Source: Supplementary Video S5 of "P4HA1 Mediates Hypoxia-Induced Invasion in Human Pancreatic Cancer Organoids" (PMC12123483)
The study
The authors grow organoids from patients' pancreatic ductal adenocarcinomas, embed them in collagen I gel, film them in normal (20%) or low (1%) oxygen, and test whether oxygen level and the collagen-modifying enzyme P4HA1 affect how they behave in the gel, including whether they invade it.

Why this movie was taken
It is the control for the P4HA1 knockdown experiment in normoxia; the matching knockdown movie is Video S6. The organoid carries an empty lentiviral vector (pLKO.1), so P4HA1 is not knocked down. The knockdown was done in two patient lines, PDO4 and PDO11; the caption does not say which is shown. Single panel, transmitted light (differential interference contrast, 10x objective), with no fluorescent marker described for this movie. The methods give one image every 30 min in normoxia, for 3 to 4 days at 37°C; no clock is visible in the first and last frames. Scale bar stated as 100 µm.

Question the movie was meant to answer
What do the shape and border of a control organoid do over time in collagen I in normoxia, and does it invade the gel or not?

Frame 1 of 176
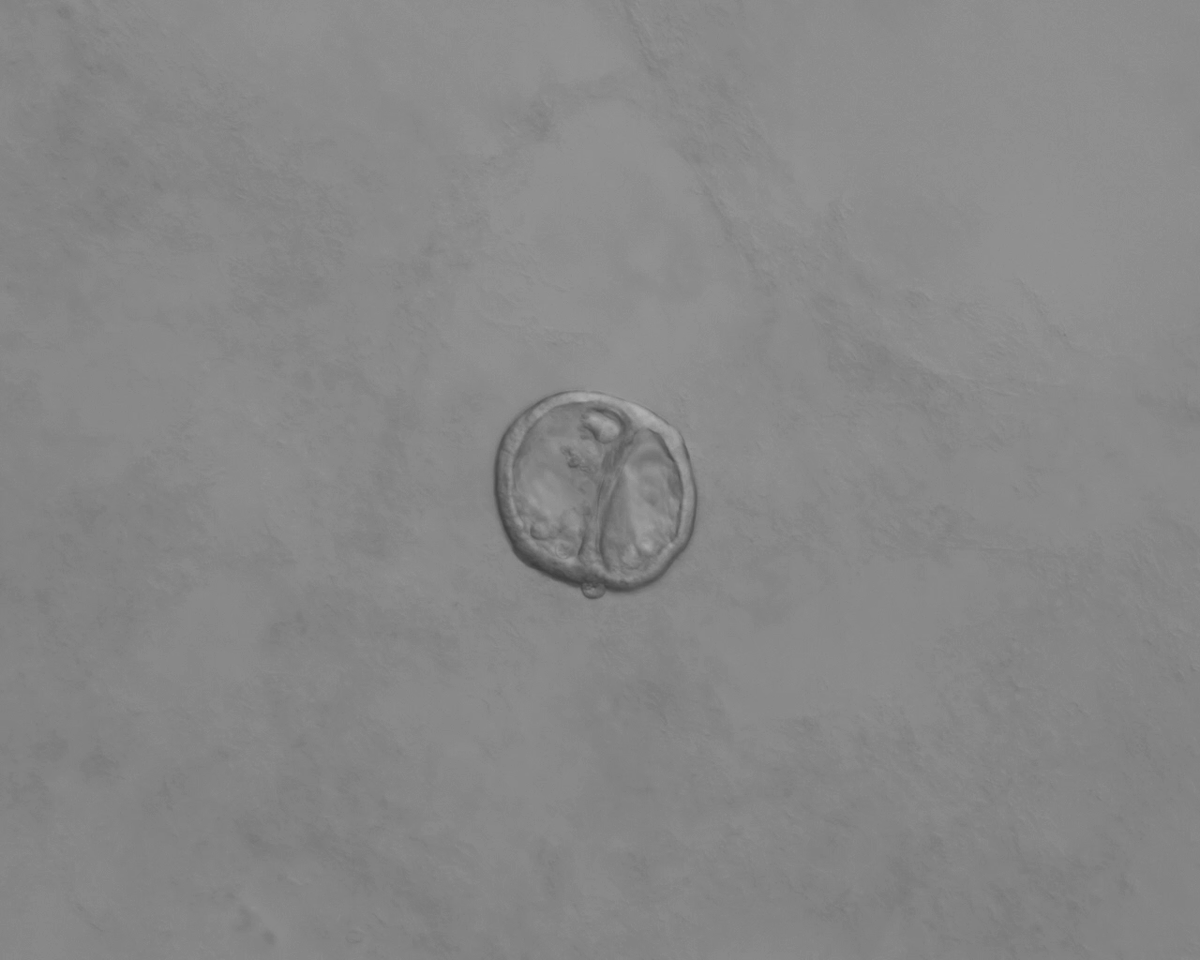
The system is a small epithelial cyst built by human pancreatic cancer cells, which still keep much of the organisation of the duct they came from. In such cysts, cells joined by adherens and tight junctions normally turn their apical side to the lumen and their basal side to the matrix, while ion and fluid secretion, with water following, keeps the lumen inflated. Here a thin, continuous wall encloses two compartments separated by a septum, perhaps from two cysts that fused or from an incompletely merged lumen; one focal plane could also make a fold look like a partition. Rounded bodies and granular material inside are probably shed or dying cells and secretion.

Around it lies collagen I, the main fibrous protein of the pancreatic tumour stroma. P4HA1 hydroxylates prolines in new collagen so that its triple helix is stable, and it needs oxygen to do so. With the empty vector and 20% oxygen, both are left in place, so this organoid sets the baseline for the knockdown.

At the start the organoid is cohesive and non-invasive: its basal border is smooth, with no strands or leading cells entering the gel. The one exception, a small round body outside the wall near the septum's base, looks more like a bleb or extruded cell than an invasive protrusion.

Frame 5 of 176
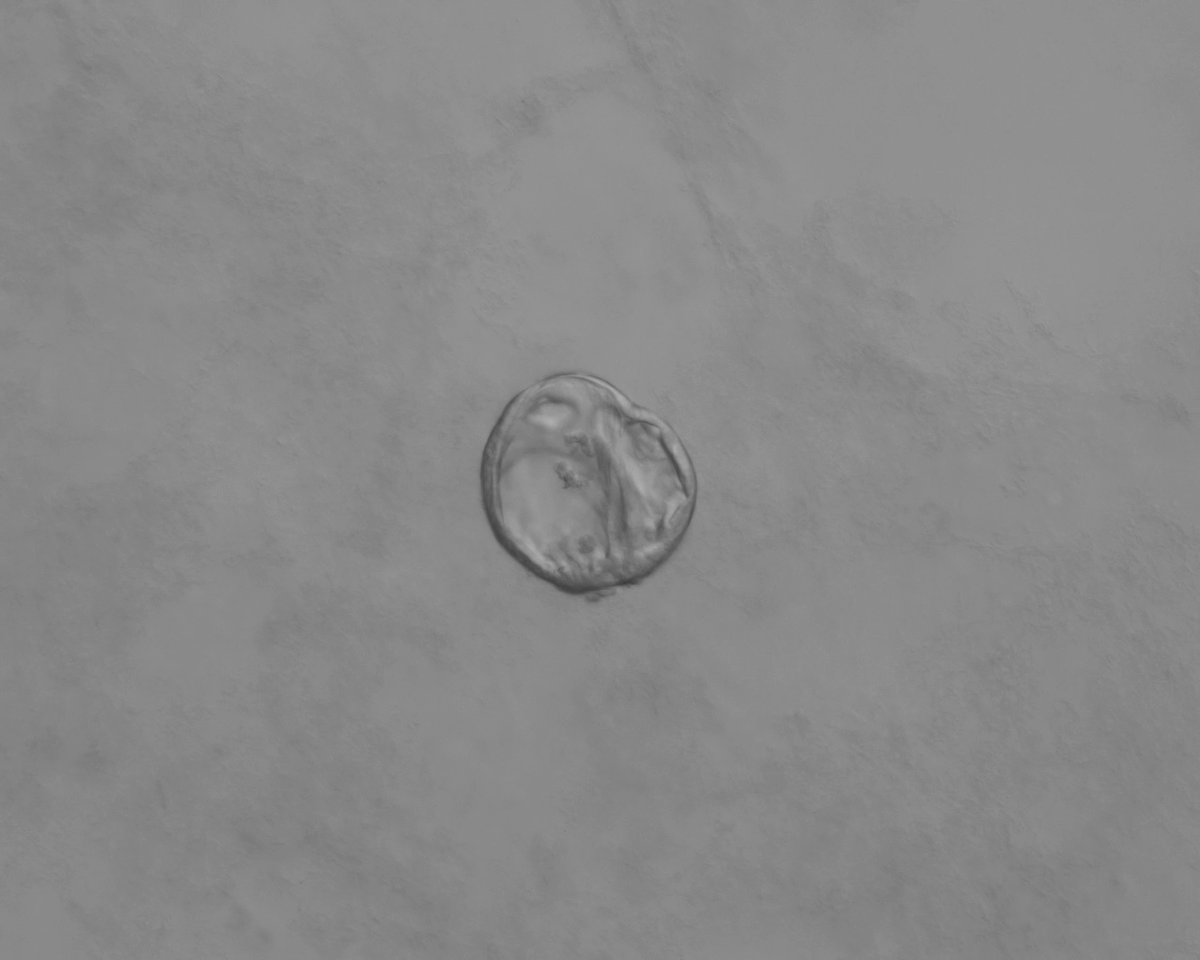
The organoid is swelling and appears to be turning inside its collagen pocket, while its wall stays closed. Its outline gains about a tenth in area in about two hours, or roughly 5% in diameter, as the wall thins, especially around the larger compartment. That points to fluid entering the lumen and stretching the epithelium more than to cell division, although a shift in focal plane could add to the apparent thinning.

The septum swings steadily by about 25°, and the vesicle near its top and the debris below move around the same way. This suits rotation of the whole cyst; in human mammary organoids in collagen, rounded end-buds rotate persistently by collective migration [PMC10903482]. Local bending of the septum is also possible. The small outer body stays behind as the septum's base moves past it, which favours an extruded cell or debris over an invasive protrusion.

A shallow notch forms where the septum meets the wall, perhaps because the septum tethers the wall as the compartments inflate. No cells enter the gel.

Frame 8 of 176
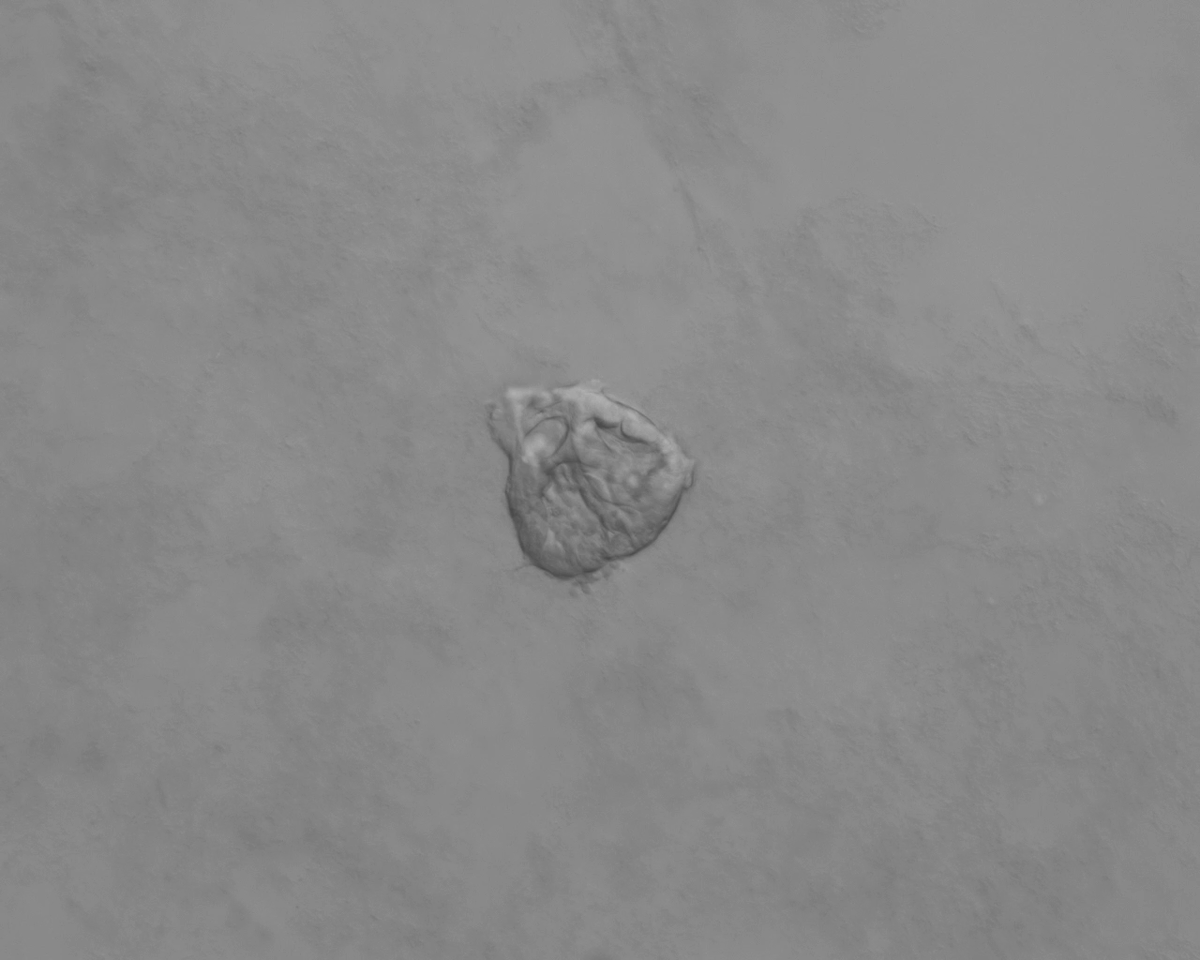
The cyst has deflated: after a last small swelling and turn, it collapses abruptly within one 30-minute interval and shrinks further in the next. Its outline loses nearly a quarter of its area, and the open lumens are replaced by a folded, cobbled cell layer. Such speed suits luminal fluid escaping through a breach or loosened junctions, probably as pressure stretched the thinning wall, with elastic recoil and actomyosin then pulling the cells together. No tear is visible, so a primary contraction that expelled the fluid is also possible.

The collagen follows the wall inward from all sides, by about 4% of the cyst's diameter over the hour. The cells therefore probably stay attached to fibres as they retreat; the gel may be recoiling from lost pressure, being pulled, or both.

The small vesicle near the top stays open, so it may be a sealed, separate lumen. The septum now lies along a furrow, and turning is no longer clear.

The wall retreats unevenly, leaving corners near its former border where cells probably still grip collagen. These ragged corners and the debris left at the base reflect retraction around anchored points; no cells advance into the gel.

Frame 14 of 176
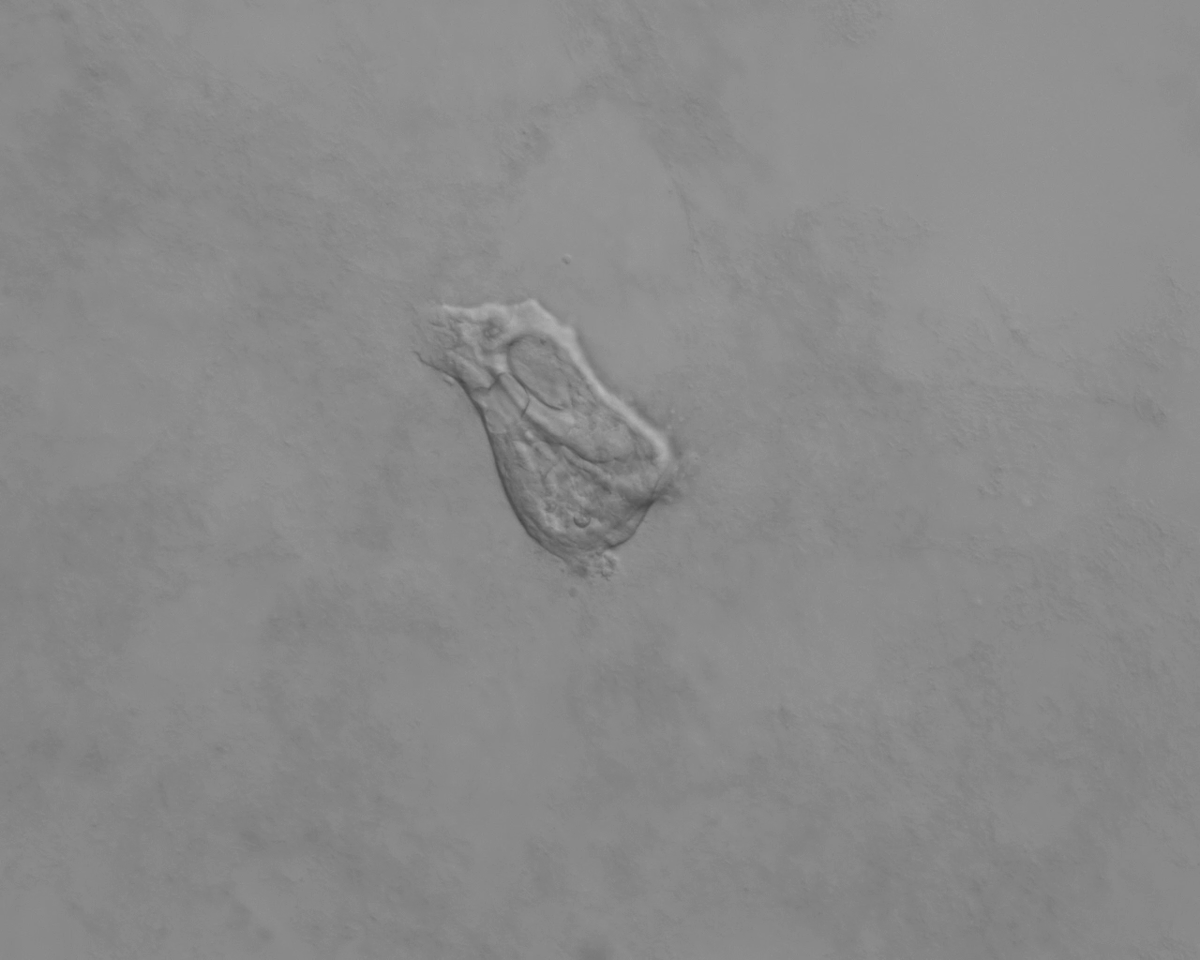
The organoid switches from recoil to outgrowth, and for the first time its cells advance into the collagen. Over about three hours the upper-left corner left by the collapse extends steadily by roughly half the cyst's earlier width, into a broad front with fine, frayed tips. The base and its debris barely move, so the tissue is stretching rather than drifting. Its outline regains over a quarter in area, back to about the size before the collapse; three hours is short for growth by division, so cells are probably spreading while some lumen refills.

The surrounding gel gives direct evidence of pulling: collagen shifts toward the organoid from above and from the opposite side, by up to about 7% of the cyst's earlier diameter near the advancing front. Probably actin-driven leading cells grip these fibres and actomyosin draws followers forward through intact junctions, an early collective invasion; the concave flanks fit tension between anchored ends. Fine spikes at the opposite corner suggest a second grip, though it barely advances.

I would now read the upper corner as an adhesion site that became a leading edge, not only a retraction remnant. Meanwhile an oval lumen reopens and lengthens along one flank, suggesting at least partial resealing and renewed secretion, while a smaller vesicle persists on the other side. The organoid thus keeps epithelial order while extending. Matrix digestion or passage through loose gel could each open the path.

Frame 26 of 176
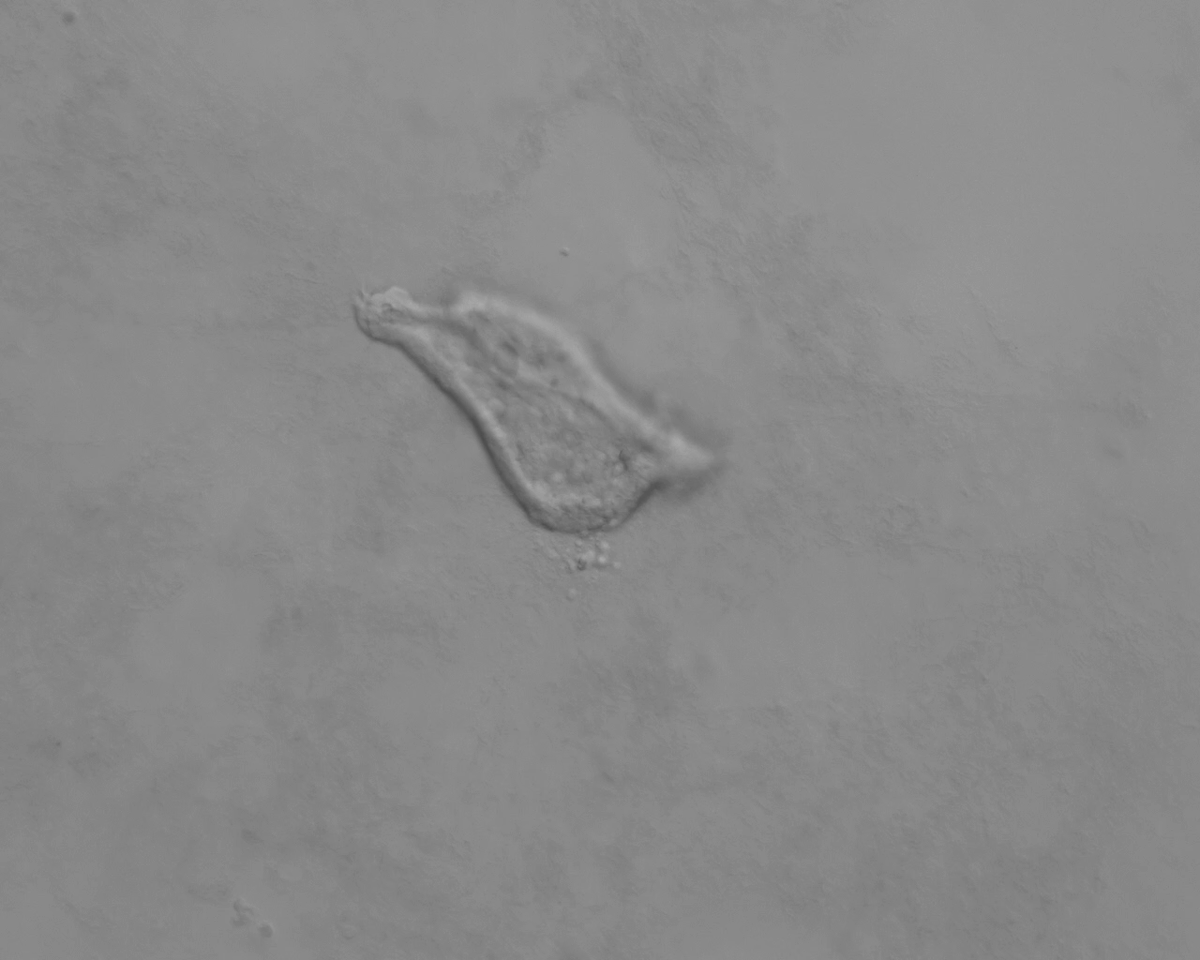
The organoid now invades as a strand led from a narrow tip. The broad frayed front first tapers, then sends a thin, straight spike into the collagen within about three hours. The spike's reach then hardly increases; instead tissue fills in behind it, leaving a neck with a blunt, ruffled end. That order suggests a leader cell probing and gripping fibres with an actin-rich protrusion, then actomyosin drawing its body and attached followers forward, though no cell borders are resolved here.

The opposite corner, which barely moved before, grows into a second protrusion, blurred probably because it leaves the focal plane. With pulling at both ends, the organoid becomes a spindle, and its base lifts away from the debris, which stays in the gel as dead or shed material.

The oval lumen shrinks from view, followed by the smaller vesicle, so the earlier resealing was at most brief. Luminal fluid was probably lost or squeezed out as the tissue stretched, although defocus may hide remnants.

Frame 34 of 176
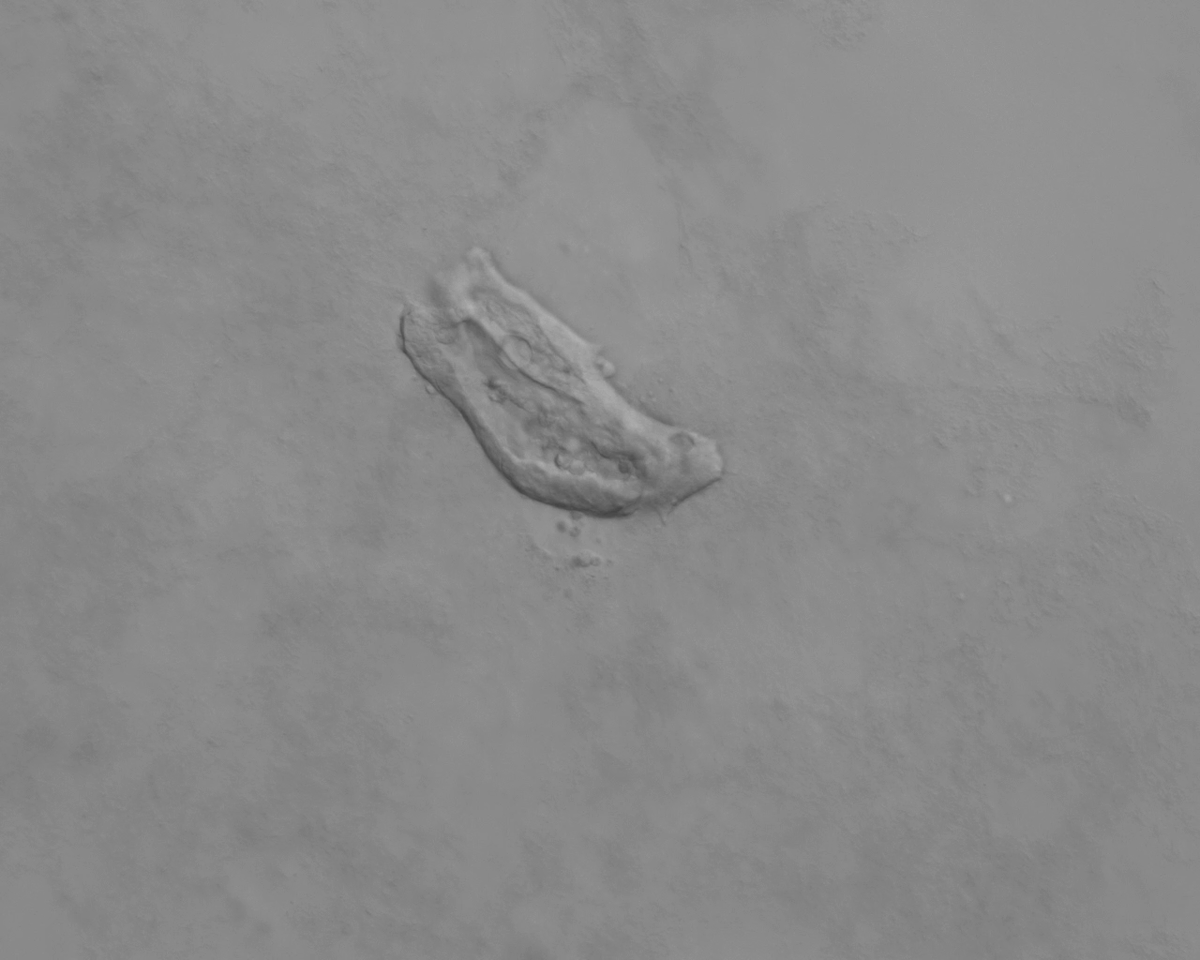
The organoid abandons its narrow lead and redistributes its grip on the collagen, so this invasion is reversible. Tissue first fills the neck behind the upper-left tip; then, mostly in the last two hours, the tip pulls back by about a tenth of the organoid's length and ends blunt and rounded. Probably its adhesions slipped or were dismantled while actomyosin kept pulling. I would therefore read the earlier strand as a probing protrusion, not yet a stable invasion path.

As it withdraws, the neighbouring shoulder sharpens into a new point, leaving a notch between two competing fronts. The opposite end holds its reach: it bristles with fine spikes, then broadens into a smooth lobe, now sharper partly because it entered the focal plane. Its anchorage probably outlasted that of the retracting tip.

Elongated clefts and rounded bodies become clearer inside, either folds between cell layers or partly reopened lumen holding shed cells. Small blebs dot the flanks, but no cell is seen leaving the group.

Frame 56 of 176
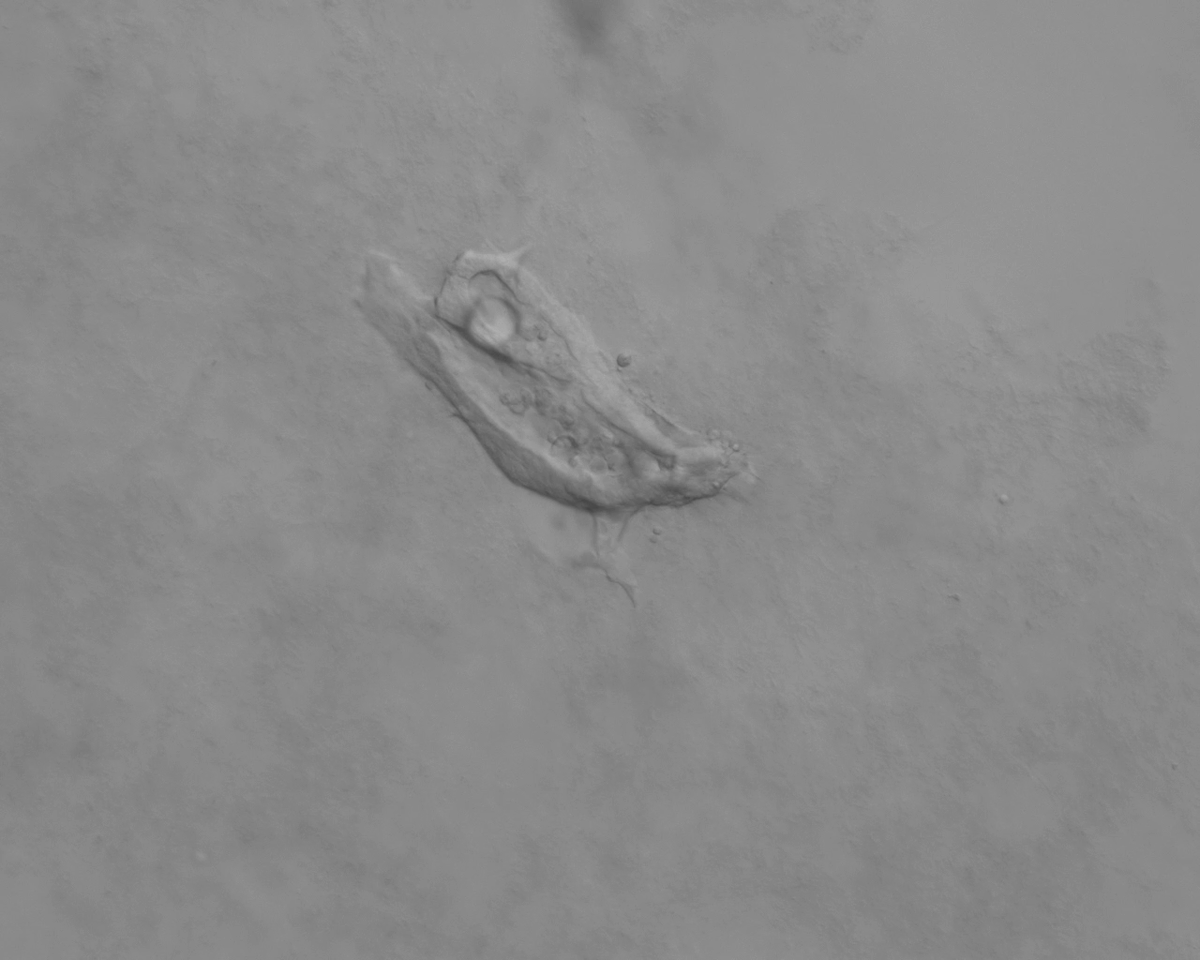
The organoid now invades from several sites at once, though its main body stays cohesive. The blunted left tip was only pausing: over about 11 hours it sends out a spike, fans into a forked front, then fills into a thick finger well beyond its former limit, so I would no longer call that lead abandoned. Such probe-then-fill steps suit actin-driven grip on collagen followed by contraction. The neighbouring front barely gains; its spikes change direction without lasting advance.

About midway, cells at the base also push out a pointed protrusion. By the end a longer, branched one reaches the old debris, probably probing between fibres; whether it is the same protrusion is unclear. The opposite end frays and advances slightly.

Behind the stalled front, a round vesicle enlarges steadily, which suggests a sealed lumen, or a large vacuole, filling with fluid. Secretion and invasion thus coexist. A small body left beside the flank looks shed or dying rather than migratory.

